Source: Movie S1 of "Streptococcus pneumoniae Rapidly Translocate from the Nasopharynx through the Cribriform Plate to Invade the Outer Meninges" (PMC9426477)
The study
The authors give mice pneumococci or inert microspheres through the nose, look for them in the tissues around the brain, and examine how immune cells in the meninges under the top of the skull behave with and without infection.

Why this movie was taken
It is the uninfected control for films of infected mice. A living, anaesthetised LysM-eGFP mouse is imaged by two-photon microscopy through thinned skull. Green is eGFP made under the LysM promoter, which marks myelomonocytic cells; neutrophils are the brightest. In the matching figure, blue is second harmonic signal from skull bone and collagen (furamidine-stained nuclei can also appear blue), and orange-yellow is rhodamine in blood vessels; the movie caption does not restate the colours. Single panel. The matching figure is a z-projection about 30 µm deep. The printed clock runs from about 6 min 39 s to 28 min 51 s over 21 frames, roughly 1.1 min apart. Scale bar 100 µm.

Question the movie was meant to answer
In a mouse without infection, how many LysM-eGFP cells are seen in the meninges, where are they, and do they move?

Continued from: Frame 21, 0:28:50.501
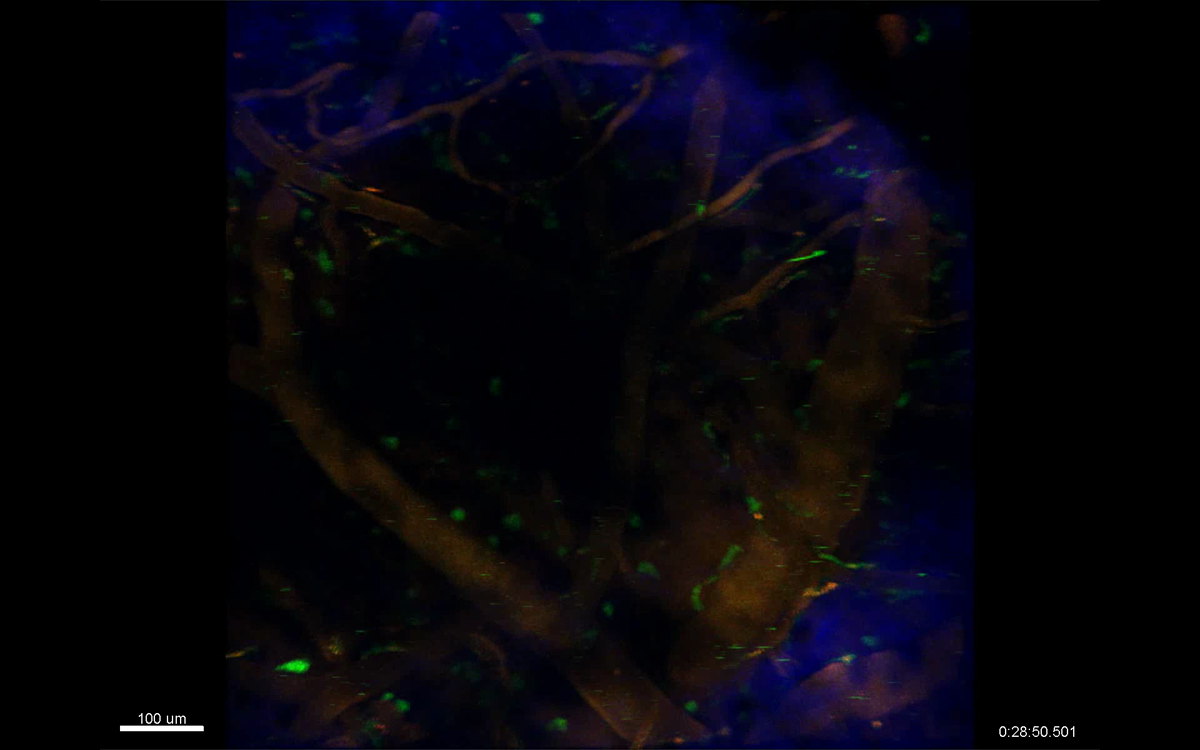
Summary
The uninfected meninges maintain two myeloid pools: a sparse, settled population around the vessels and leukocytes carried through them. A few dozen LysM-eGFP cells, rounded between vessels or elongated along walls, keep their positions from 6:39 to 28:51, although some change shape. They are probably macrophages or other quiescent myeloid cells. Short dashes, about nine in ten of them over rhodamine-filled vessels in the opening minutes, change in every frame, as expected of leukocytes in flowing blood. Dashes become less than half as numerous after the first five frames; rhodamine and fine image grain fade too, so this need not mean fewer cells.

Between these states, occasional bright cells, probably neutrophils or monocytes, pause at vessels. One appears beside the wide trunk at 9:58, and another is stretched inside a side branch at 17:43. Others lie over the middle vessel at 18:50 and along a thin feeding branch at 28:51. Pausing is rare from 21:03 to 25:29. The longest clear stop spans 26:36 and 27:43, with only dim signal left there at 28:51. No cluster forms. This fits weak adhesion and little chemoattractant, neither of which was measured.

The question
The movie answers this well for one field. About 30–45 compact LysM-eGFP cells are distinct at any time across a field about 0.9 mm wide (roughly 45 per mm²), with more dim or elongated ones, scattered between vessels and along their edges. About 85% of compact cells lie within 6 µm of a cell in the next frame, and most of the rest are dim or brief. Nearly all the clear ones are in the same places at start and end. The clearest exception creeps about 16 µm over the opposite trunk. Obvious movement is largely confined to vessels, shown by changing dashes and by cells that come and go. In the authors' infected film at 10 hours, a similar measure finds about 170 compact cells per mm² and only about half still in place after a minute, so this method does detect crawling; display settings differ, so the ratio is approximate. An exact count is unsafe because dim cells vary with focus. The projection cannot separate cells inside vessels from those outside, eGFP alone cannot identify them, and one mouse cannot establish variation.

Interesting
1. Leukocytes return to the same spots: the middle-vessel crossing at 18:50 and 26:36, a faint side branch from 7:45 to 11:05 and at 16:37, and a short branch of the wide trunk at 12:11, 19:56 and 26:36. Narrowings or locally sticky endothelium could slow them; low confidence, as events are few. Fast imaging with depth, before and after blocking P-selectin or integrins, would test this.

2. The brightest cell stays within about 5 µm throughout, but lengthens from about 25 to 30 µm and narrows. It could be a retained neutrophil or a strongly labelled macrophage. I am confident it does not migrate, but unsure what it is. Ly6G and macrophage labelling, plus longer imaging, would distinguish these.

3. A dim cell over the upper part of the vessel opposite the wide trunk is present from the first frame and creeps toward the vessel's edge at about 0.7 µm a minute, while a neighbour moves only 2–3 µm. Monocytes patrolling healthy vessels elsewhere crawl at roughly 9–36 µm a minute (PMC8485030), so it is not moving like a typical patroller. It could be a firmly adherent leukocyte or a perivascular macrophage. Confidence in the movement is moderate, in identity low. Deeper stacks and an intravascular leukocyte label would test it.

